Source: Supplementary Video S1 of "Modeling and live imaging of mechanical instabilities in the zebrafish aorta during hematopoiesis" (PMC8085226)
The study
The authors combine a mathematical model of the dorsal aorta, treated as a thin elastic tube under blood pressure and axial stress, with live imaging of zebrafish embryos. They study the period when some endothelial cells of the aorta wall are known to convert into blood stem/progenitor cells.

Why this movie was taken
It provides the time course of the dorsal aorta in a living embryo, for comparison with the model. The embryo is Tg(kdrl:caax-mCherry), with no other treatment described than anaesthesia (tricaine), pigment inhibition (PTU) and mounting in low-melting agarose at 28 °C. The single greyscale channel is membrane-targeted mCherry driven by the vascular endothelial kdrl promoter. The aorta runs lengthwise; the paper places the cardinal vein on its ventral side. Spinning disk, 20X; each frame is a maximum projection of 20 planes 3 µm apart. Filmed from 30 to 60 hours post-fertilization; the printed clock runs from 0 to 1790 min, about 10 min per frame. Scale bar 25 µm.

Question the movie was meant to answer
Do the shape and diameter of the dorsal aorta and the appearance of its wall change over this period, and if so how, when and where?

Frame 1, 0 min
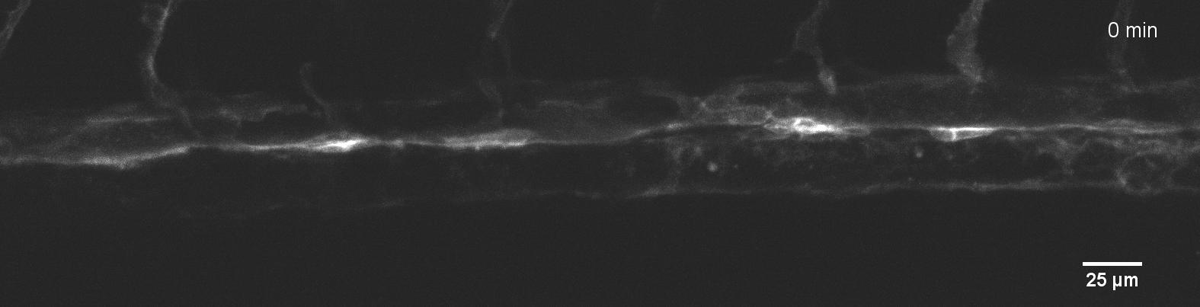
The dorsal aorta is a tube of flat endothelial cells carrying blood away from the heart under pulsing pressure, with the cardinal vein returning blood just beneath it. Membrane-bound mCherry outlines the endothelium of both vessels; the blood-filled lumens stay dark. Pressure pushes the wall outward, while tension along the body axis stretches it lengthwise. In zebrafish generally, from about this age, some floor cells bend out, round up and leave beneath the aorta as blood stem/progenitor cells (endothelial-to-haematopoietic transition). The movie asks how the aorta's calibre and wall change meanwhile.

At 30 hpf the aorta already has an open lumen, and intersegmental vessels rise from its faint roof. Its calibre is uneven: the brightest roof membranes lie only 15-18 µm above the floor and are irregular, while the outermost faint roof line is about 20-25 µm away. The floor gives the strongest signal, probably because aortic and venous membranes lie close together there and are seen edge-on in projection. Elongated, spindle-like bright patches punctuate it; these could be thicker floor cells, perhaps future haemogenic ones, or simply overlapping membranes. The floor is otherwise smooth, and no cell is clearly rounding out of it, so emergence is not yet evident.

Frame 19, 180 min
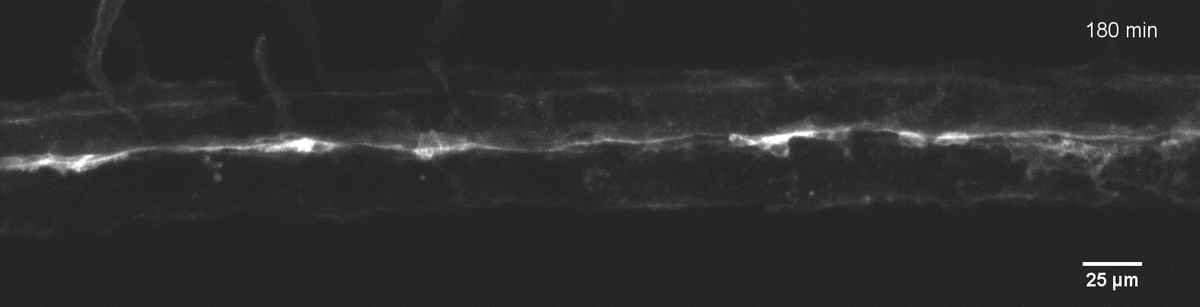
Over these three hours the aorta widens and becomes a straighter, more even tube. The irregular membranes crossing its middle stretch fade, and by 60 min a nearly continuous, though faint, roof runs parallel to the floor. The brightest roof membranes move from about 15-18 to 19-22 µm above the floor, and the outermost roof line from about 22 to 28 µm, in every stretch. The vein beneath keeps nearly the same depth over the same time, which argues against a simple tilt of the embryo. Pressure distending a compliant wall while endothelial cells rearrange would explain this, though the movie does not report pressure or growth.

The floor is more active than the roof: its thick patches persist for hours as they shift along with the vessels above, which favours real cells over chance overlap. One patch shortens into a compact outline by 60 min. Farther along, a larger patch thickens by 30 min, then its membranes keep reorganising, with a short projection toward the aortic lumen from 120 min. These may be haemogenic cells changing shape, but none has visibly detached.

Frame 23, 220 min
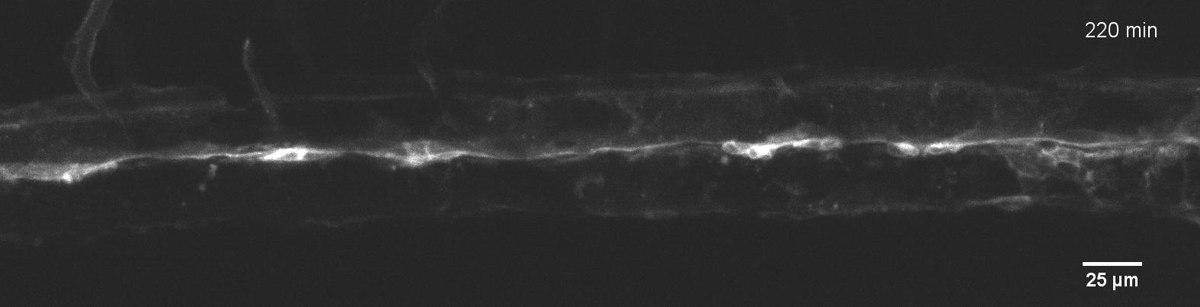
The aorta keeps widening gently over these 40 minutes while its floor cells keep remodelling. Roof and floor stay nearly parallel, but the span to the outermost roof line grows from about 28 to 30 µm, and the brighter inner roof line rises by 1-2 µm as well. The earlier straightening was therefore part of a continuing expansion rather than the approach to a fixed size.

In the close-up, the solid bright floor patch gradually resolves into a spindle-shaped membrane outline around a darker interior, clear by 200 min. This suggests a cell with a visible body lying along the floor, although slight rotation or a neighbour sliding away could also reveal it. The compact cell next to it keeps changing outline but stays in place. Farther along, another thick patch loses its ventral spur and becomes a chain of small, partly rounded outlines by 220 min, with a low, faint mound above it on the luminal side. These cells may be thickening before haematopoietic emergence, but all remain in line with the floor and none has left. Beneath the far end, the net-like membranes, probably venous or subaortic endothelium, also rearrange.

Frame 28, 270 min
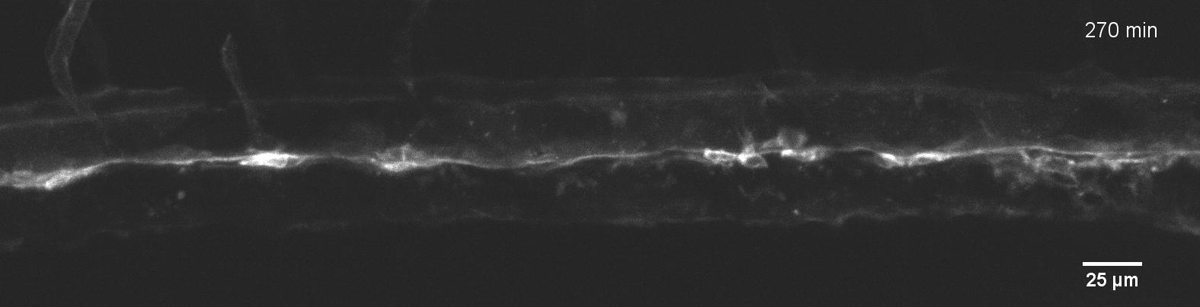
A cell in or overlying the aortic floor now contracts and rounds up on the luminal side, the clearest sign yet of a cell leaving its flat endothelial shape. At 220 min it is a low, faint mound about 25 µm long over the thick floor patch in the middle stretch, well downstream of the spindle cell. It steepens by 250 min, and between 260 and 270 min it becomes a compact outline about 10 µm wide around a darker interior, still touching the floor. Contraction and loss of spread contact with its neighbours would explain this.

Known haematopoietic emergence in zebrafish goes mainly outward, beneath the aorta, so a luminal bulge could be an early stage, a side-wall cell seen in projection, or a division or dying cell. The floor patch just upstream of it also reshapes, sending short projections into the lumen from 240 min, a taller one by 260 min. A bright body in the vein at 250 min appears only once and cannot be traced to the floor. The aorta meanwhile goes on widening, its span to the outermost roof line rising from about 30 to 32 µm.

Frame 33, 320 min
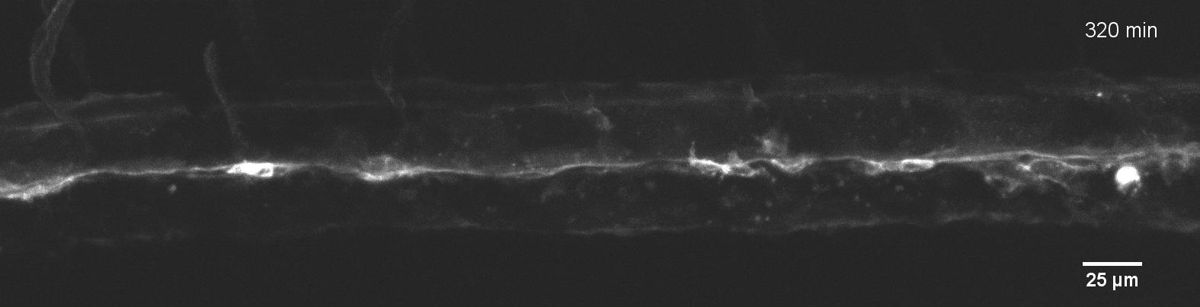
The rounding cell on the luminal side of the aortic floor does not hold its shape. At 280 min it is a closed outline about 10-13 µm wide, but by 290 min it has spread into an irregular tuft that stays attached to the floor, and a closed outline is beginning to reform within it by 320 min. It is therefore probably a reshaping cell still in place, not an established emergence.

Other floor cells become more compact. In the close-up, the upstream spindle-shaped cell shortens from about 24 to 19 µm, and its dark interior gains a blunt end. Its neighbour keeps a luminal dome above a ventrally bowed base. Farther along, a thick patch resolves into a box-like outline about 14 µm long. Cortical contraction probably drives this compaction, though rotation could contribute.

A very bright body about 10 µm wide appears beneath the floor only at 320 min, so its origin is unknown. The aorta widens by about another 2 µm, to 34 µm at the outermost roof line; a second, inner line, about 24-29 µm from the floor, moves away from it in parallel.

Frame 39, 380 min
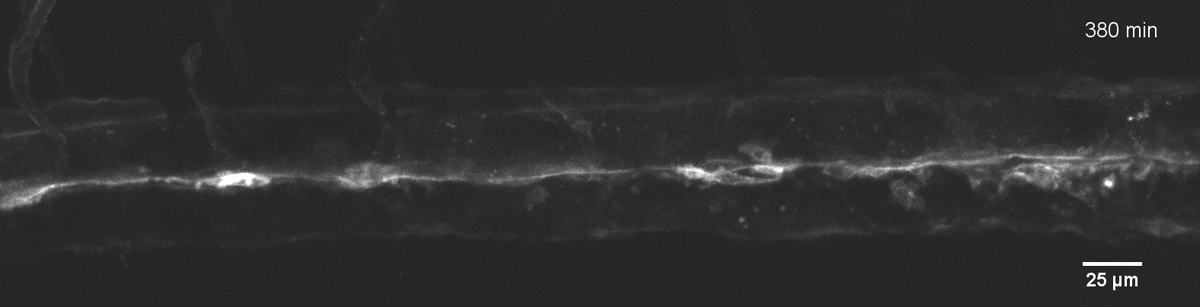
A floor cell now drops out beneath the aorta, the first shape change here in the direction of haematopoietic emergence. Beyond the luminal tuft, the box-like cell contracts to a small rounded outline by 350 min, narrows to a ventral foot at 360 min, and by 370 min is a ragged body slung under the floor. At 380 min an outline about 10-13 µm wide hangs mostly clear of it, while the floor above looks continuous. Because each step stays at the same place along the vessel, this is probably one cell, though a venous or subaortic cell sliding beneath cannot be excluded.

Elsewhere, compaction proves reversible. In the close-up, the upstream cell loses its blunt end by 350 min and lies again as a tapered spindle, about 22-26 µm long, its dark interior divided by a membrane that could be a fold or a border with a second cell. The luminal tuft regains a closed outline, about 14 µm wide, while floor membranes beneath it separate around a long dark space, suggesting a living, reshaping cell.

The very bright body is gone by 330 min, so it was probably passing. The aorta widens to about 36 µm.

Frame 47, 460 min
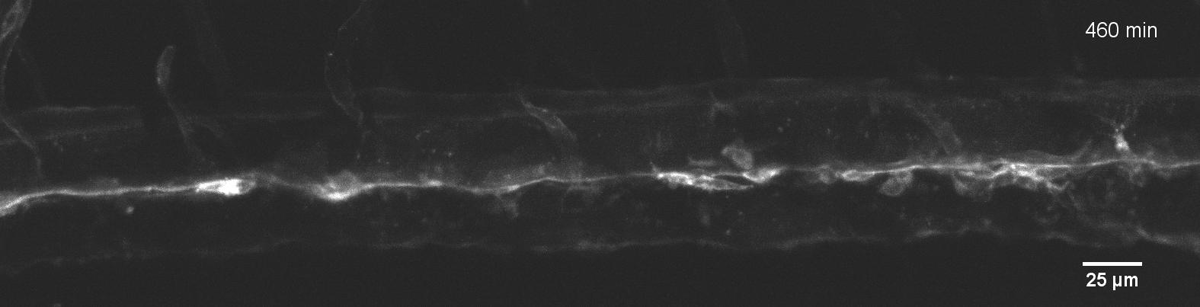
The rounded cell beneath the aortic floor pulls free and then returns, so its exit is not yet a departure. At 390 min it lies about 9 µm below the floor, tethered by at most a thin strand; by 420 min it is back against the floor and remains there. Staying with the tissue argues against a passing blood cell.

The floor also bends locally, most clearly at the cell downstream of the spindle cell. At 380 min it is a low mound on a nearly flat floor. From about 410 min its base bows ventrally, and by 430-460 min it forms a bright cup about 8 µm deep beneath a rounded luminal dome. Cup-shaped bending toward the subaortic space is typical of zebrafish haematopoietic emergence (PMC6105311), so this is a good candidate. It is still attached on both sides, and its earlier bowing did not last. The spindle cell shows no sustained shortening.

The luminal tuft loosens, then closes again. At the far end, a spiky, branched membrane rises above the floor, possibly a side-wall endothelial cell. The aorta widens more slowly now, from about 36 to 37-38 µm, so bending and expansion proceed together.

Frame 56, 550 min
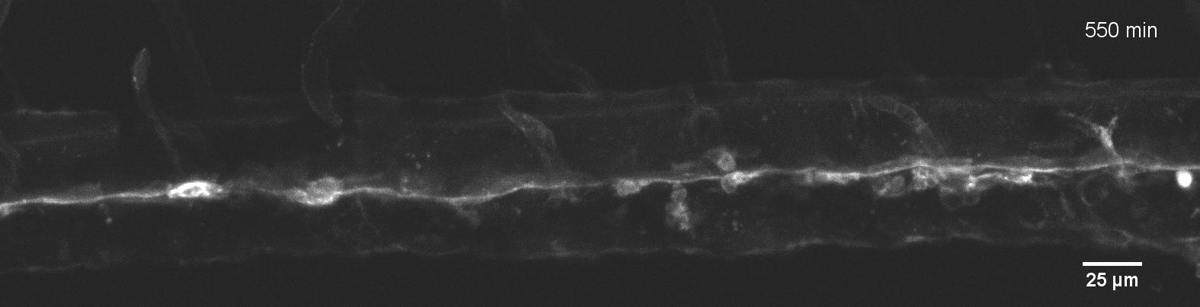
The aortic floor now sheds material ventrally, the best evidence so far for a cell leaving the wall. In the middle stretch, the membranes around the long dark space gather into a frilled clump by 480-500 min and sag below the floor by 520 min. By 540 min a lobed body hangs largely clear of it, about 10 by 18 µm at 550 min, beneath a thin floor that looks continuous. This direction fits haematopoietic emergence, with neighbours closing the gap, but the irregular outline and a small separate piece at 540 min leave cell fragmentation or a migratory cell possible.

Nearby, the luminal tuft remains attached, with a compact outline now just beneath it. Farther along, several rounded outlines line the floor's underside, still close to it.

In the close-up, the spindle cell becomes arched around a clearer dark interior, without sustained shortening. Its neighbour fills out from a cup into a thicker, rounded body, still anchored. The aorta's span is about 38 µm: it gains another 1-2 µm upstream but hardly changes farther along, so its rapid expansion is levelling off. The brief bright bodies at 500 and 550 min are probably passing cells.

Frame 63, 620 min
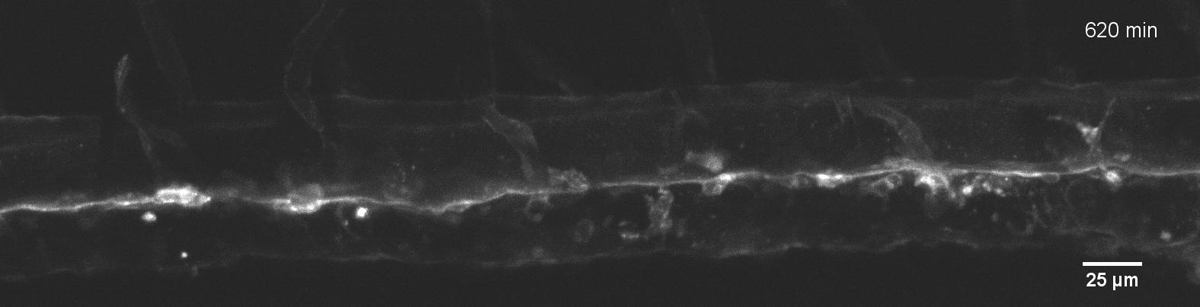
The cell that dropped from the floor in the middle stretch stays beneath the aorta instead of being carried off. Its lobed body keeps its place along the vessel, extending thin fingers that meet the floor at 590 and 620 min and pull clear of it in between, for example at 580 and 600 min. Holding position against venous flow shows adhesion, and the probing fits a migratory cell or an emerging progenitor still holding the floor by a foot; an attached venous cell remains possible.

Upstream, another cell begins to crawl. A bright patch in the floor spreads, raises a projection into view above the floor at 580 min, and by 600-620 min is a lobed body creeping toward the vessel that crosses the aorta.

Farther along, a thick bright patch under the floor breaks into small granules from about 580 min, scattered by 600-620 min, while neighbouring rounded outlines persist. This fits fragmentation of dying or stressed cells. The spindle cell remains about 22-23 µm long; a body about 6 µm wide beneath its tip at 600-610 min has left that place by 620 min. The neighbouring cell has a luminal dome above a bright base, and the luminal tuft stays anchored. The aorta's span is about 38-39 µm, a further slight increase.

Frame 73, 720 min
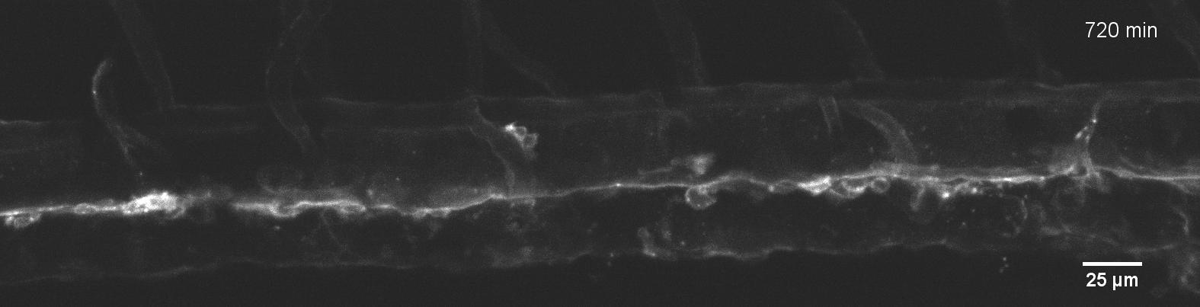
The lobed cell beneath the middle stretch now gives up the aortic floor and crosses the vein. It still touches or nearly touches the floor up to 700 min, but at 710 min its top lies about 17 µm below, and by 720 min faint remains rest by the lower venous wall. This is the first clear transfer of a floor-derived body away from the aorta, though whether it is a progenitor, a migratory cell or a dying cell is not shown.

The lobed cell at the crossing vessel climbs: lying at the floor until 650 min, it stretches along the vessel at 660 min and is a compact, lobed body about 20 µm higher at 670 min, near 1 µm per minute, then stays there. This is active migration on the vessel wall.

In the close-up, the spindle cell stays about 22-23 µm long, with a loop of membrane sagging beneath its downstream end, about 9 µm across by 700 min and still attached. The next cell flattens from its cup and spreads along the floor, so that shape was reversible. Beneath the luminal tuft, a rounded outline about 11-12 µm wide hangs from 650 min. The aorta widens to about 40 µm.

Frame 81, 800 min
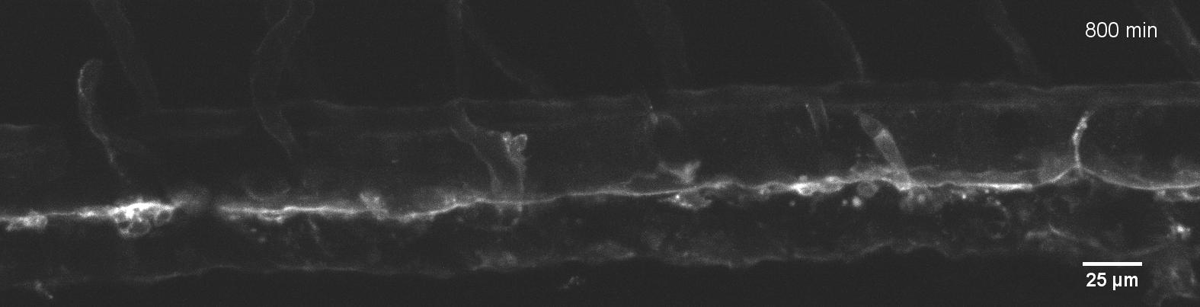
A stalk rising beside the aorta thins and pulls its base into a sharp peak: its broad, splayed foot narrows by 750 min, and by 790-800 min it is a taut strand meeting the floor line at a point. This suggests tension at a junction. The spiky membrane noted earlier may therefore be a sprout from the vein, overlying the aorta, rather than an aortic side-wall cell. Another tube crossing the aorta acquires a blunt upper end by 790 min, perhaps by retracting or remodelling its connection.

Beneath the peak, a rounded outline up to 13 µm wide appears at 750-770 min, then flattens toward the floor and fades, so no departure is shown. The rounded candidate beneath the luminal tuft holds until 760 min, then tapers and collapses, leaving small bright remnants; flattening, fragmentation or unseen release are all possible. The brightest upstream patch instead gains rounded outlines ventrally, still attached. Very bright venous bodies appear only briefly, probably passing cells. The aorta's span creeps up to about 41 µm, so it is still widening, but slowly.

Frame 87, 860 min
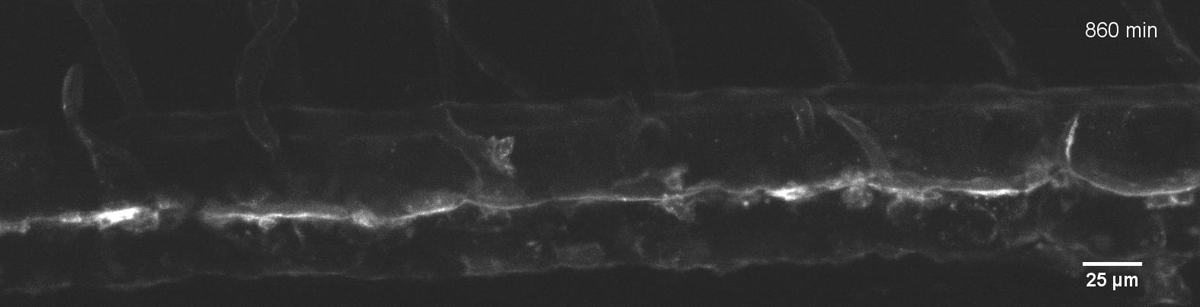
A cell beneath the aortic floor now enlarges into a rounded body, another candidate for haematopoietic emergence. In the close-up, its outline is about 8 µm wide at 800-820 min, becomes larger and lobed by 830-840 min, and is a rounder profile about 12 µm across at 860 min, still touching the floor. A cell bending outward, or a neighbour sliding over it, would explain this; it has not left. The granules around it mostly disappear by 830 min, through flow or perhaps uptake.

Just downstream, a thick floor patch gains a curved ventral membrane by 850-860 min. Upstream, the small rounded outlines beneath the brightest patch flatten back, so those bulges were reversible.

The tube crossing the aorta now tapers continuously toward the roof, so its earlier blunt end was not lasting retraction and may have been a cell border. The lobed cell beside the intersegmental vessel loses its visible link toward the floor yet holds position. Aortic calibre shows no clear change.

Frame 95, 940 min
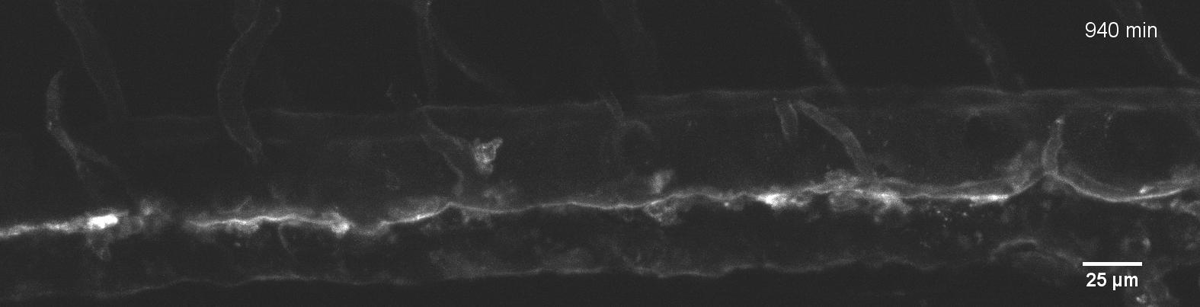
A cell at the brightest floor patch changes shape and extends ventrally, renewing the case for emergence upstream. In the close-up, the patch compacts from about 16 to 12 µm long, while the scalloped membrane beneath it becomes a rounded outline by 900-910 min, deepens to a bulge about 10-12 µm across at 930 min, then tapers to a ragged tip at 940 min. Contraction with outward bending would explain this, but the last shape also suits a collapsing bleb or a migratory cell; no separation is shown yet. In other zebrafish embryos, emerging cells bleb and extend processes beneath the aorta well before they let go (PMC6105311).

The enlarged cell farther downstream loses its round profile into thick, irregular floor membrane by 930-940 min, so it has not demonstrably left. At the far end, the taut stalk broadens into a dimmer profile, suggesting relaxation, lumen opening or rotation. The lobed cell beside the intersegmental vessel holds position.

The aorta has almost stopped widening: its span is now about 42-43 µm, roughly a micrometre more than 80 minutes ago.

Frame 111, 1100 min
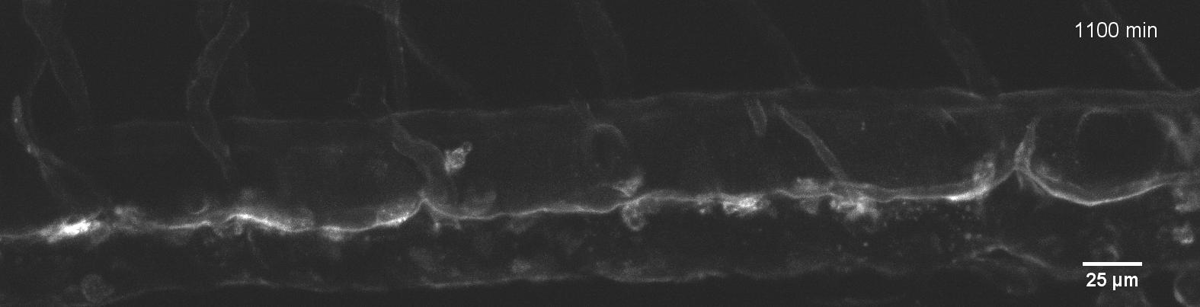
A rounded cell leaves the aortic floor and reaches the vein's lower side, the most complete departure so far. In the upstream part, the bulge under the brightest patch rounds up at 960-990 min, is only loosely linked to the floor by 1010 min, and at 1050 min is a smooth outline about 13 µm wide some 15 µm below it. By 1070-1100 min it rests near the lower venous wall, while the floor patch stays in place. Slow, step-by-step travel from one site argues against a passing blood cell and fits haematopoietic emergence; its identity is not reported.

The floor becomes scalloped: it is held up where tubes running beside the aorta meet it and bows ventrally between them, with peaks at two such junctions by 1100 min and a smooth arc beyond the far stalk. Pressure on a compliant wall held at these points would explain this. The tubes are probably venous intersegmental vessels joining the vein.

Farther along, a bright floor cell extends a rounded protrusion about 7-8 µm wide at 1020 min and loses it by 1050 min, which fits reversible blebbing. The aorta's span, about 43-44 µm, has reached a plateau.

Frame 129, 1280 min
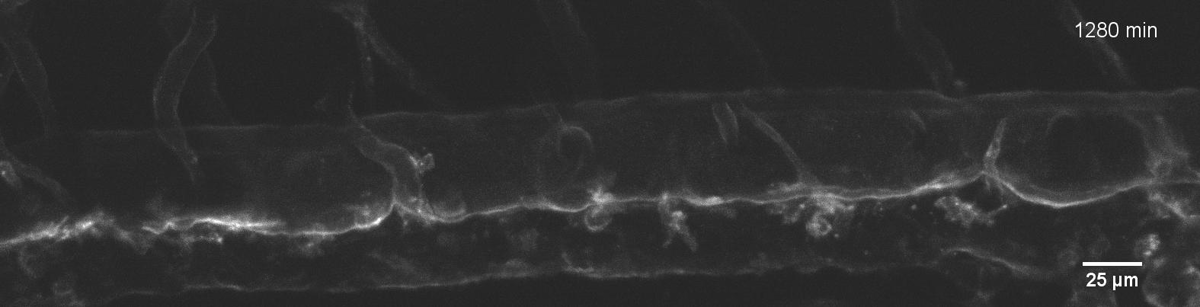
Floor cells now move onto the ventral face of the aorta, the direction expected for haematopoietic emergence. Just upstream of the far stalk, a cell seems to squeeze through the floor line: material gathered on its luminal side at 1100-1120 min becomes an hourglass at 1130-1140 min, a small luminal knob joined by a narrow neck to a body hanging below. By 1200 min the knob has shrunk, and a ragged, granular body lies below an apparently continuous floor. Overlap of two cells could mimic this. In the middle stretch, an elongated bright floor patch compacts to a rounded body by 1190 min, drops beneath the floor by 1200-1220 min and ends as a lobed, dangling cell nearly 20 µm long. The irregular shapes also suit migratory or dying cells, and clean release is not shown.

The lobed cell beside the vessel crossing the aorta elongates along that vessel by 1220 min, then becomes a smaller outline pressed against it, perhaps by spreading onto or partly joining its wall.

The floor stays pinned at the vessel junctions. The aorta's span dips from about 43-44 to 42 µm, the first hint of narrowing. The very bright venous bodies at 1160 min are probably passing cells.

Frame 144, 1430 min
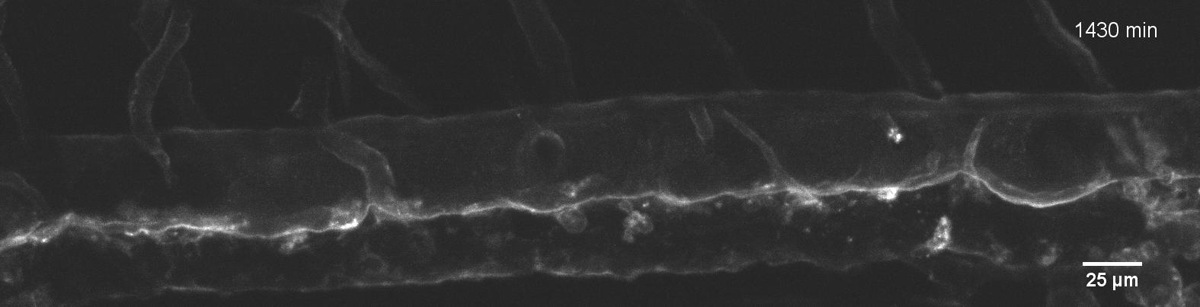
A cell beneath the aorta lets go of its floor and ends on the opposite, ventral membrane, probably the vein's lower wall. Just upstream of the far stalk, the ragged body hangs upright below the stalk's foot by 1330 min and thins into a strand about 26 µm long that nearly spans the gap at 1400 min. By 1430 min only a compact body about 14 µm tall remains on the lower membrane. Stretching, lower attachment and rear retraction suit a migratory cell, perhaps a released progenitor, since such cells crawl amoeboid-fashion in the subaortic space (PMC6105311), or a macrophage carrying labelled debris; its bright granules also allow fragmentation. Unlike the smooth, rounded cell that left upstream earlier, this one bridges both walls as it goes.

Nearby, a bright floor spot appears at 1360 min and grows to about 8 µm, perhaps a compacting or dying cell. The middle dangling cell shortens into a lobed body just beneath the floor, while the lobed cell beside the crossing vessel disappears from its place by 1380 min, its fate unclear. The aorta's span slips to about 41 µm, with the junctions still pinned.

